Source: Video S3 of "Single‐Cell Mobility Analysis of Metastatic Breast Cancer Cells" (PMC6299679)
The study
The authors build a microfluidic chip that holds single human breast cancer cells in separate channels, so each cell's movement can be measured and chosen cells recovered for gene expression analysis.

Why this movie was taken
It is the time-lapse of cells on the chip. Cells were loaded, one per hook, and left for 1 h before filming in a stage-top incubator, in low-serum (1%) medium. The cell line is not stated; the paper uses MDA-MB-231, SUM-159 and MCF-7. The view is greyscale transmitted light, with no fluorescent marker visible. Several parallel PDMS channels run vertically (nominally 30 µm wide, 15 µm high); each has a small capture hook mid-channel, and the hooks form one horizontal row. Channel ends lead to the inlet and outlets. The caption gives time as hour:min; the four-field clock runs from 00:00:01:00 to 00:00:14:11, apparently about 1 to 14 h, but its last field may count video frames. No scale bar.

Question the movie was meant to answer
How does each isolated cell behave in its channel over time, and do cells differ?

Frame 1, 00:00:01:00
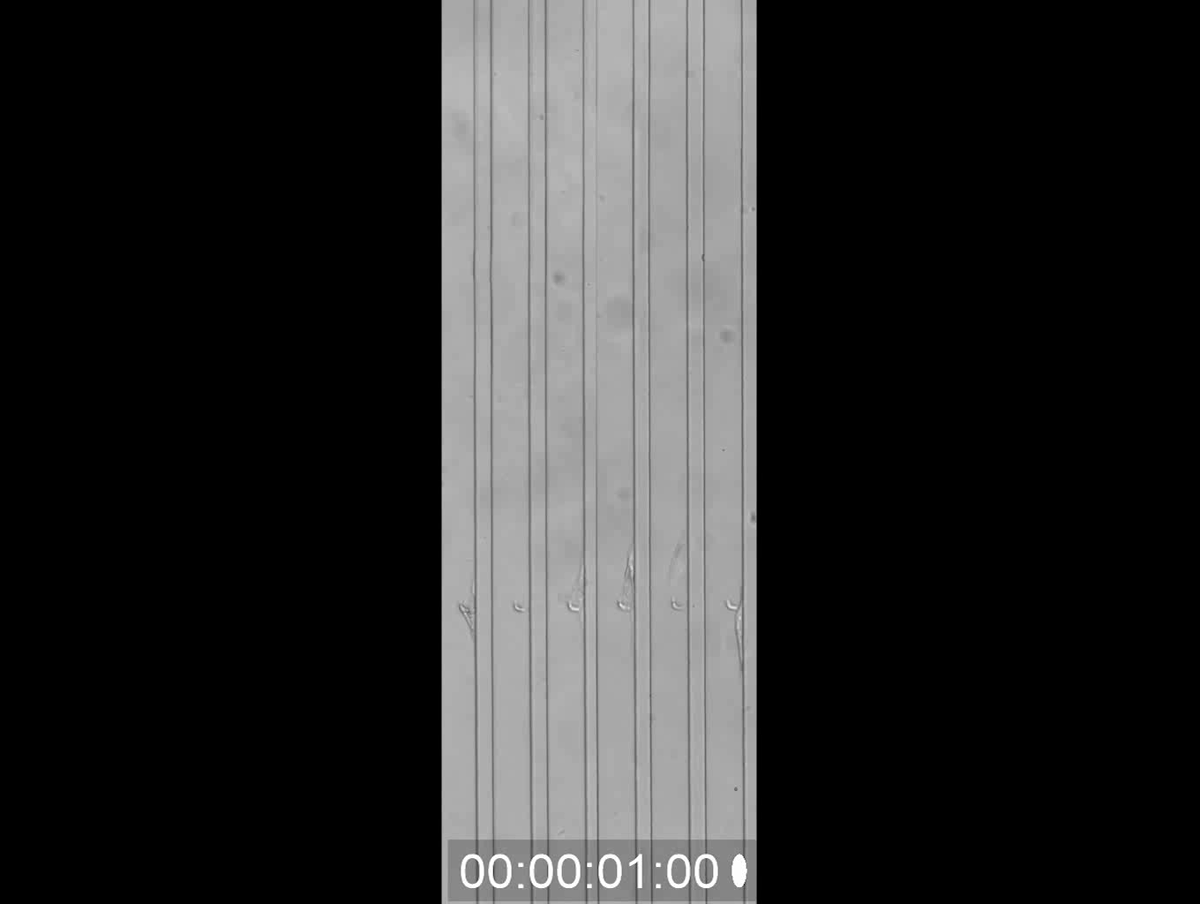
Each occupied channel holds a single human breast cancer cell, so its crawling can be followed without contact from neighbours. In other work, such mesenchymal-type cells move by pushing out an actin-rich front, gripping the surface through integrin adhesions, and pulling the rear forward with actomyosin contraction. Channel walls turn this into mostly one-dimensional migration, because a cell aligned with a wall has two main options, up or down. The 1% serum limits growth-factor stimulation, so the test is how far each cell travels, how often it reverses, and whether apparently similar cells differ.

At clock 01:00 the cells have already attached and polarised. Rounded cells from suspension would be compact and bright-edged, but five channels hold thin, stretched cells with tapering ends, seen only by refraction at their edges. Three cells extend above their hooks, the one in the fifth channel very faint and so probably flat. The cell in the first channel straddles its hook, and the one in the last lies below it, stretched along the side wall. The second hook appears empty, through failed capture or early departure. The cells therefore already differ in position and shape, but one frame cannot show which end leads or whether any is moving.

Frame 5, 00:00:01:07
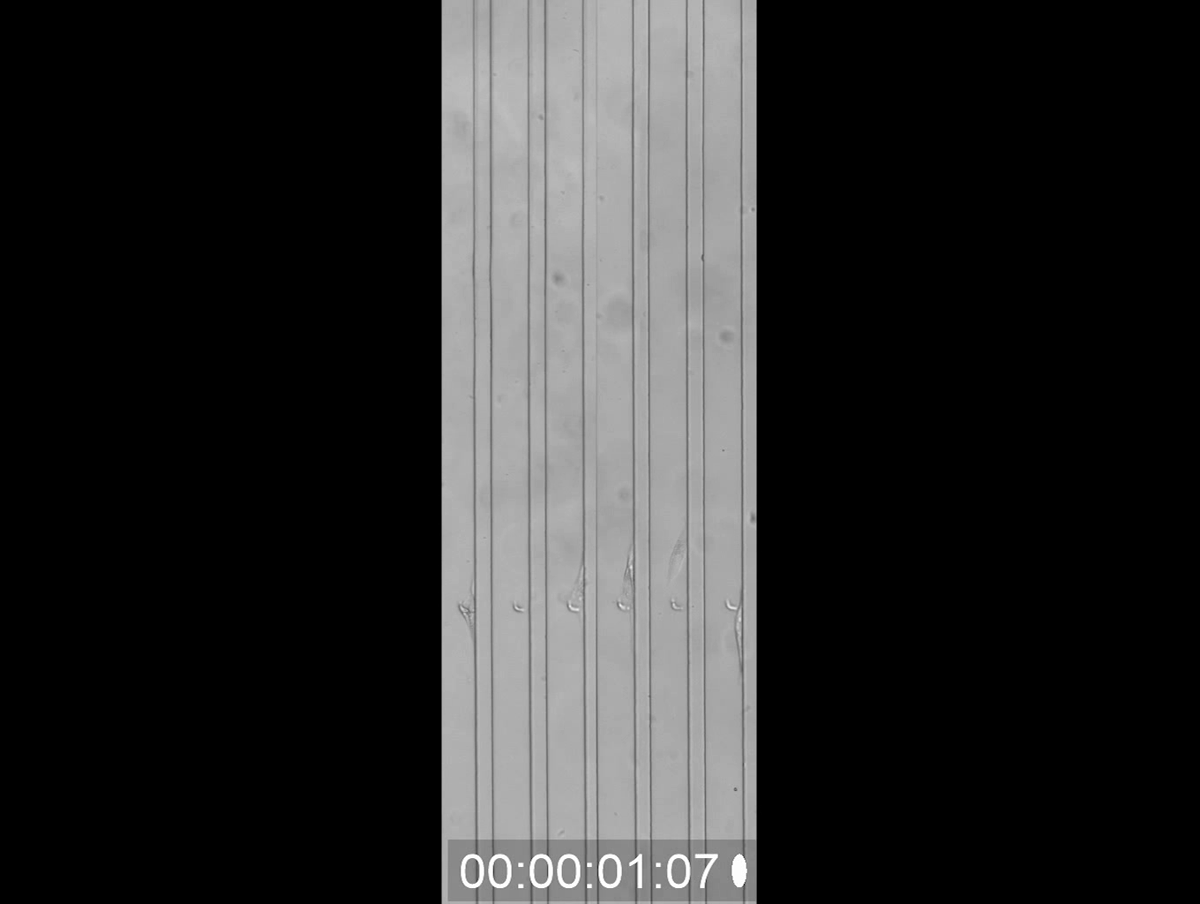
The five cells hold their ground over this short interval. Each stays stretched in the same place relative to its hook, with no clear net advance, reversal or rounding up. Staying elongated implies that adhesions still anchor the cells against their own contractile tension, but it doesn't show that they are inactive. In other mesenchymal-type cells, the front can protrude and retract repeatedly before the rear releases, and such small movements would be hard to resolve at this magnification.

The fifth cell now shows more clearly as a spindle lying just above its hook, separate from it. Much of its earlier faintness was probably image compression, so that was weak evidence that it is flat. The second hook still has no visible cell.

If the last clock field counts minutes, only about seven have passed, too few to call any cell non-motile; if it counts video frames, the real interval is unknown.

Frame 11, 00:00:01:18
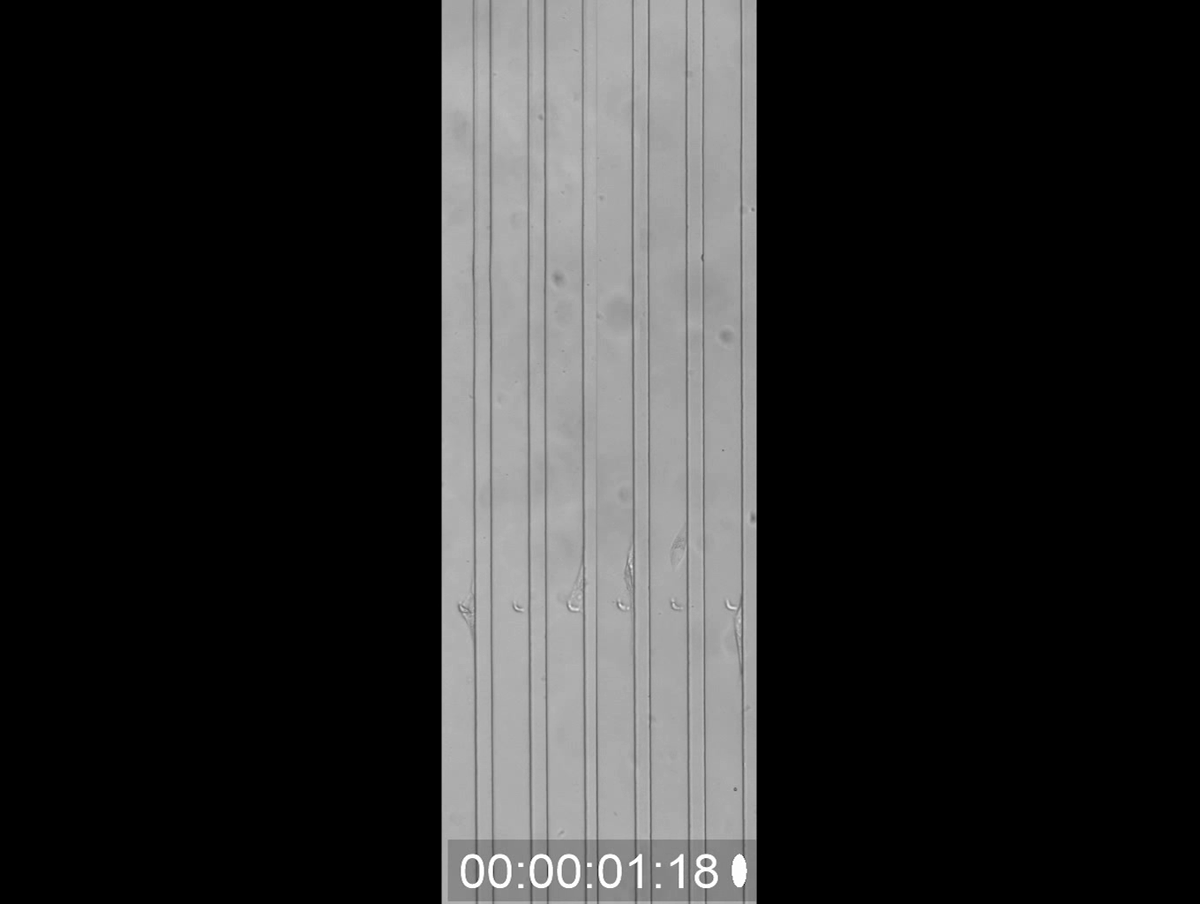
The fourth and fifth cells have begun to pull in their lower ends, the first sign of movement away from the hooks. The fifth cell's long lower taper has shortened into a broader, blunter end, and its body sits slightly farther above the hook, while its upper tip has advanced little. The fourth cell, still along its wall, has narrowed and drawn up near its hook, with its upper tip almost unchanged. Shortening from one end while the other holds suggests rear retraction: actomyosin tension probably overcame the adhesions at the lower end while those nearer the upper end held. That would make the upper end the front, but one small step cannot rule out a brief contraction or a later reversal.

The first, third and last cells stay anchored and elongated with no clear displacement. The cells are thus starting to differ in activity as well as position, though the shifts are well under a cell length.

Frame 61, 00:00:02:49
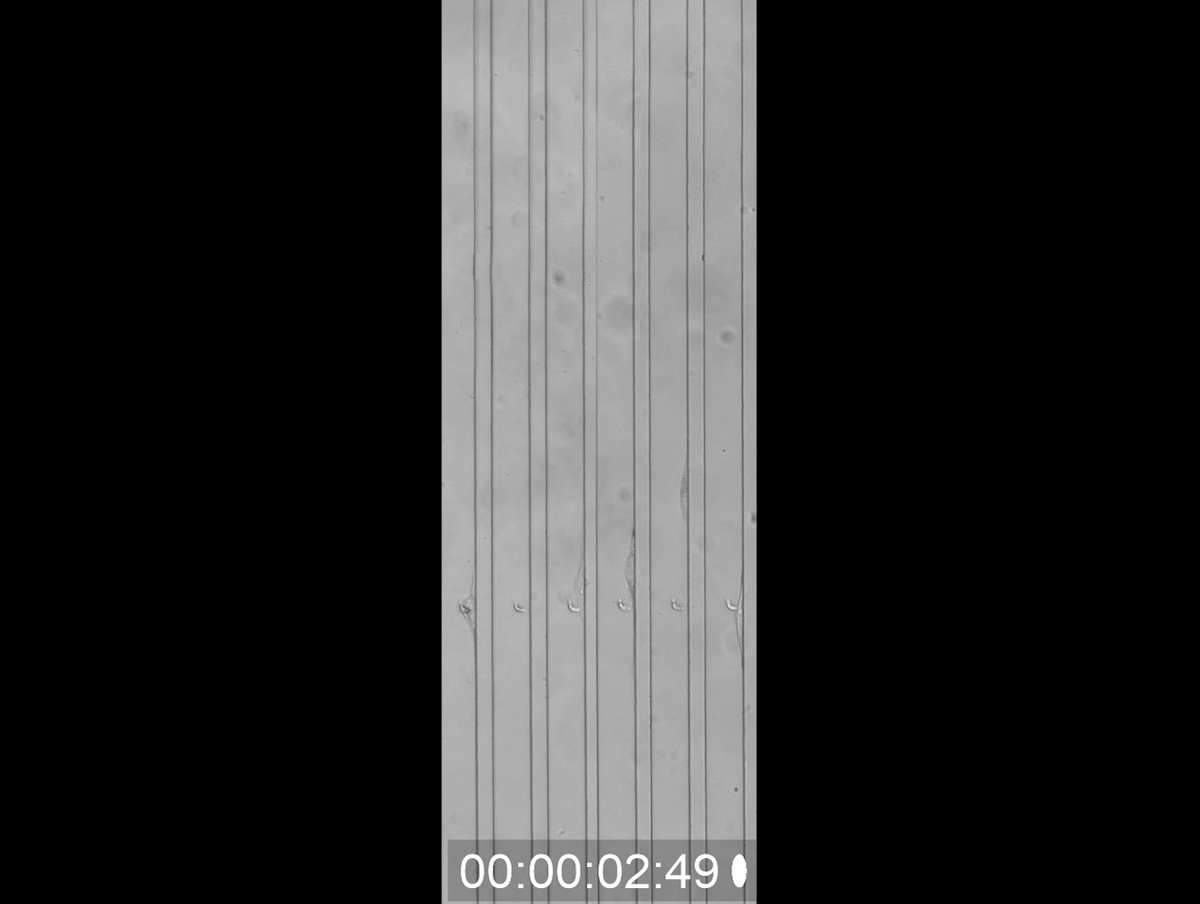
The fifth cell has turned its earlier contraction into real migration, moving up its channel by most of a cell length (roughly 40 µm if the channel is 30 µm wide). It first pulled in its lower end and became compact, then re-extended upward with a broad rear and a narrow front. This supports the upper end as the leading one. Most of the advance came in the first hour; the cell has since stretched along the side wall with little net progress. Probably its front had new adhesions to pull against when the old rear ones released, and it now waits for the next release.

The fourth cell has instead spread along its wall, its upper tip slightly higher and its lower end still near the hook, so my earlier rear-retraction reading does not hold for it. The last cell has extended a thin process upward past its hook while its body stays below. The first and third remain at theirs.

The last clock field rolls over like minutes, making this interval about 90 min.

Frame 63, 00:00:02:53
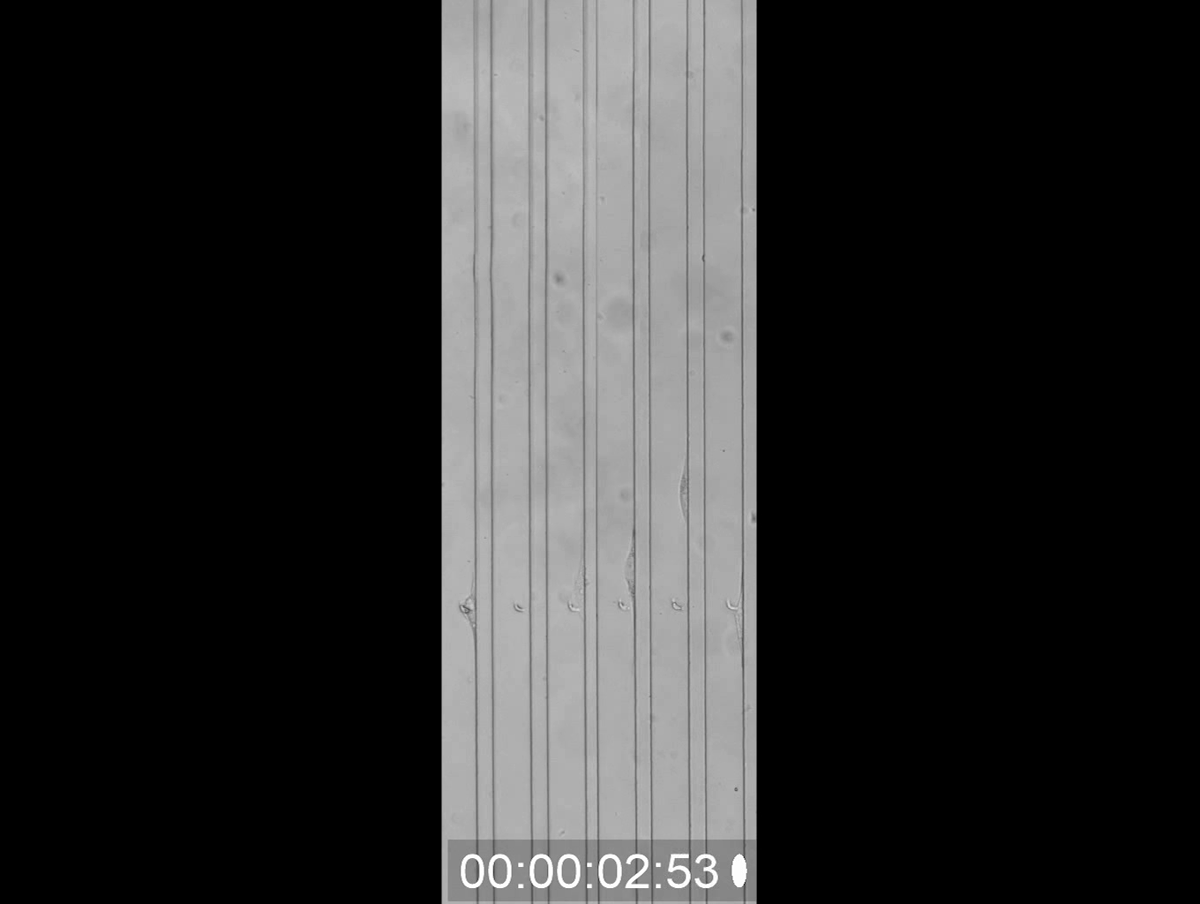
All five cells hold their positions and stretched shapes over these four or so minutes, with no resolvable advance, retraction or rounding. The fifth cell remains spread along its side wall, both tips essentially where they were. This fits a pause in which adhesions at both ends balance actomyosin tension, but it is weak evidence: at its earlier average of about 40 µm in 90 min, the cell would have moved only about 2 µm, close to what can be seen here. Its outer edge looks crisper, but so do other cells' edges, so this is probably image quality rather than a change in thickness or adhesion.

The fourth cell keeps its hold on the wall above its hook, and the last cell keeps its thin upward process, without its body following. That process has therefore persisted for at least a few minutes, though whether it can pull the cell past the hook remains open.

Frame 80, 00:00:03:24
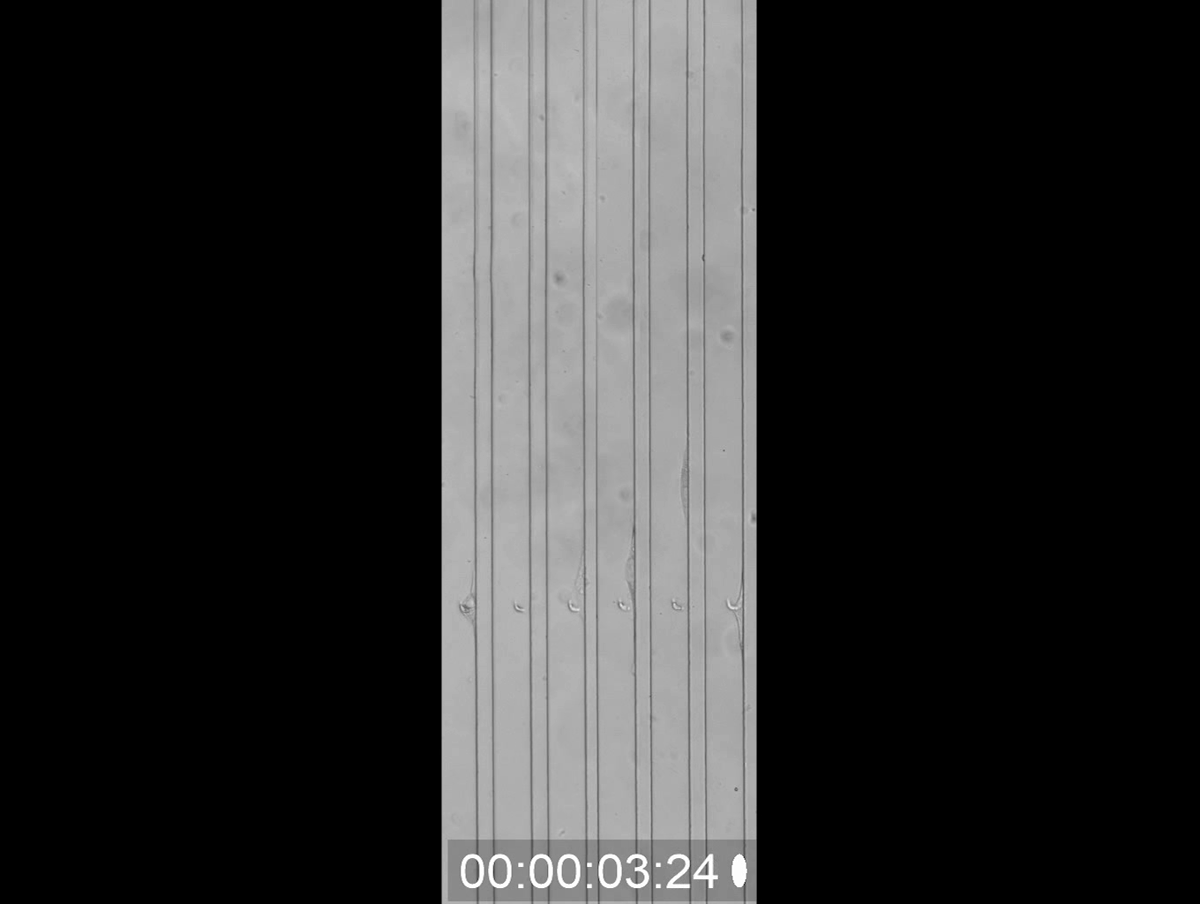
The fifth cell has resumed pushing its upper front forward over these roughly 31 minutes, but its rear hasn't followed. Its upper taper reaches farther along the side wall while its lower end stays almost where it was, so the cell is longer and slimmer. This fits actin-driven protrusion with the rear adhesions still holding. It supports the upper end as the front and suggests the earlier pause was a stage in a stepwise extend-then-release cycle. Whether the rear now lets go will test that.

The third cell, still beside its hook, has also drawn out a thinner upward taper, a possible start of polarisation. The first cell has pulled in around its hook, with shorter tapers, probably through contraction after its tips lost grip. The fourth cell keeps its hold on the wall.

The last cell's lower part looks narrower and sharper-edged, but it remains below the hook, so its upward process still hasn't pulled it past.

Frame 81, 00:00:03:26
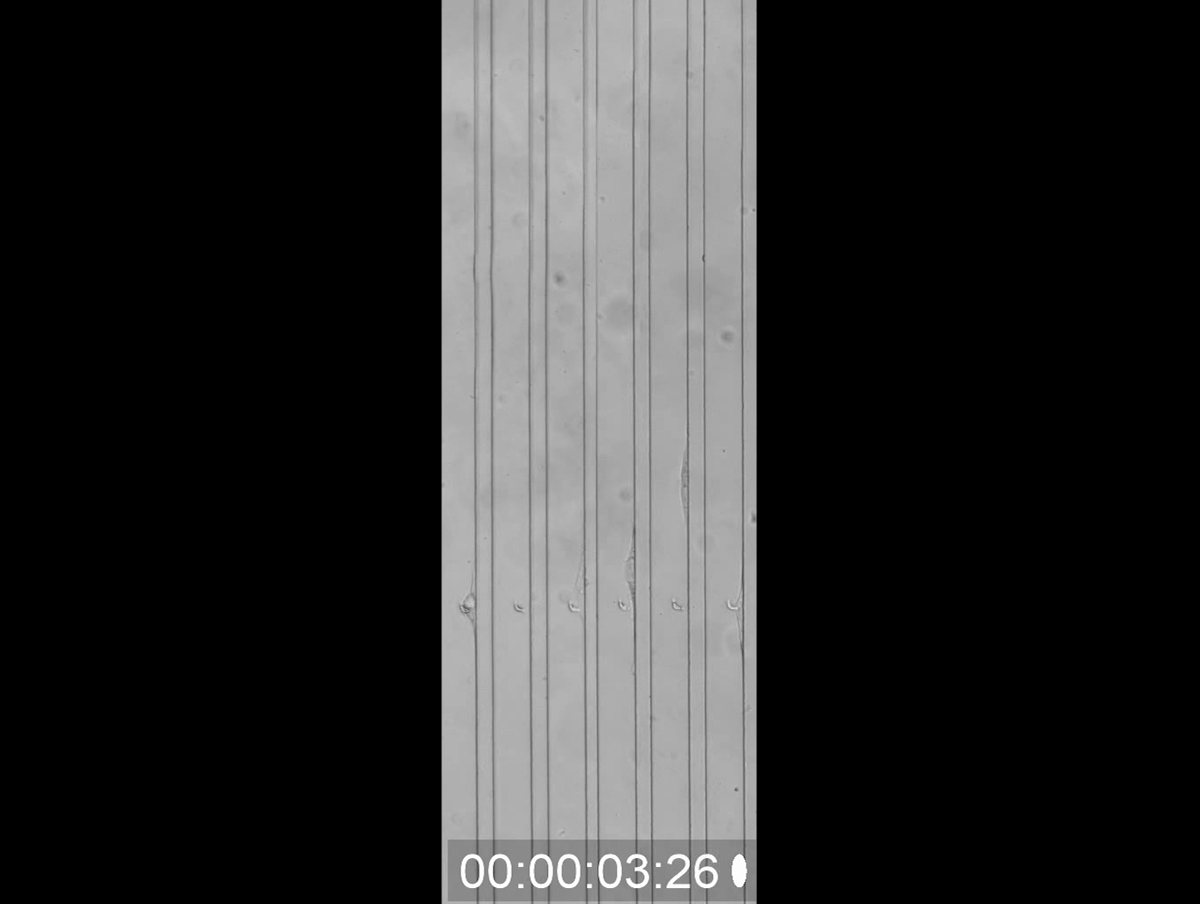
The five cells show no resolvable migration over these roughly two minutes: none clearly advances, retracts or rounds up. At its earlier average speed, the fifth cell would have moved less than 1 µm, so this doesn't show that it has paused. It keeps its long upper taper along the side wall with its lower end in place, so the new front has at least not collapsed. Rear adhesions probably still hold against actomyosin tension, and the expected release remains untested.

The first cell stays compact around its hook, so its contraction has lasted beyond a single frame. The third keeps its upward taper and the fourth its grip on the wall. The last cell still spans the level of its hook, with its lower part hugging the wall. That part's outline now looks fainter, so the sharper edge I noted before was probably image quality and not a change in the cell.

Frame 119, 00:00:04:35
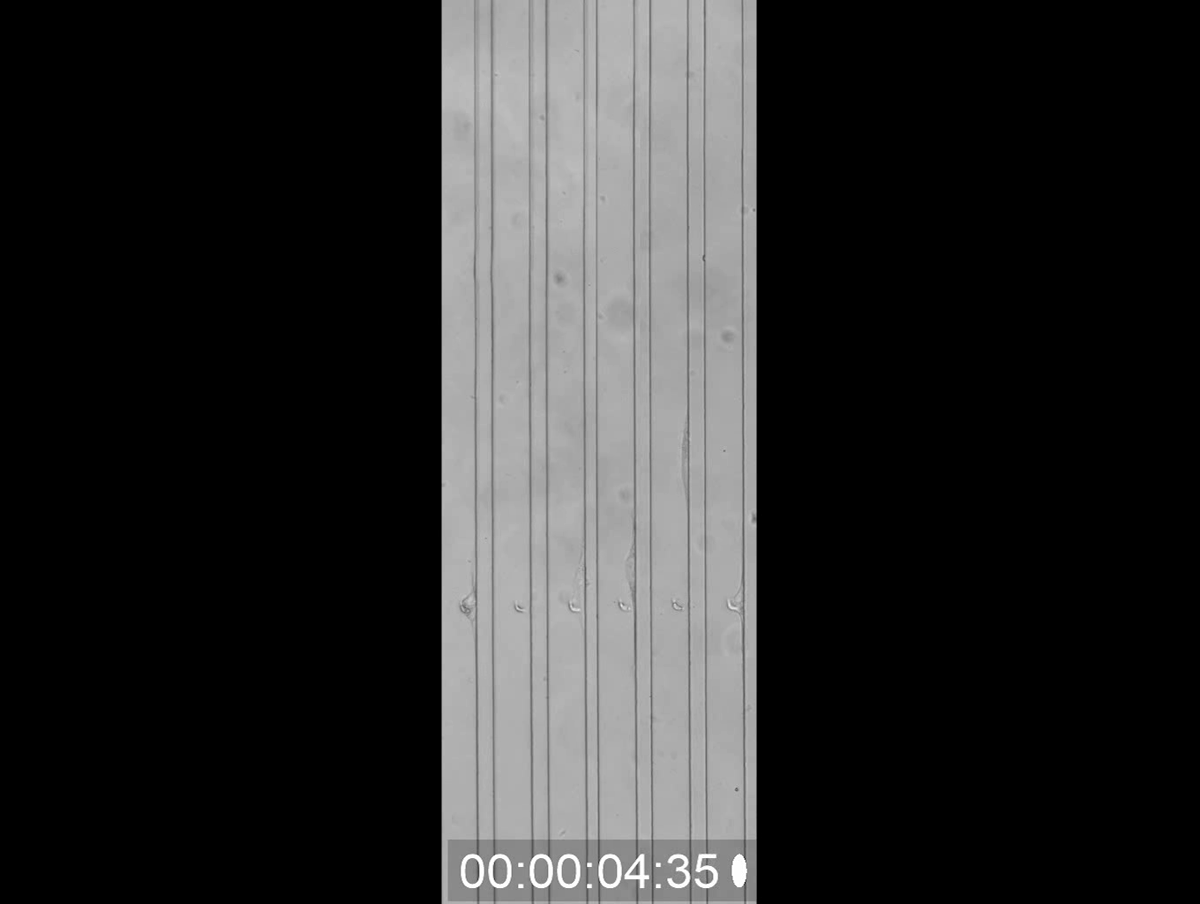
The fifth cell completes the expected step: its rear lets go and the whole cell moves up its channel, with the lower taper rising by roughly 18 µm and the body and upper tip advancing by roughly 20–25 µm over 69 minutes. The rear rises gradually rather than snapping free, which suggests piecemeal adhesion turnover under actomyosin tension while the front keeps extending. This supports the upper end as the front and shows persistence without reversal, though more slowly than in its first advance.

The last cell has withdrawn its lower part, which lay along the wall below the hook and faded mainly in the first half hour or so. What remains visible is concentrated beside and above the hook, so its persistent upper process probably held while the rear detached. The wall may hide some of the cell, so full passage past the hook is unproven.

The first cell stays compact, and the third and fourth stay anchored, without clear net movement. Isolation and the same medium therefore still leave the cells differing in mobility.

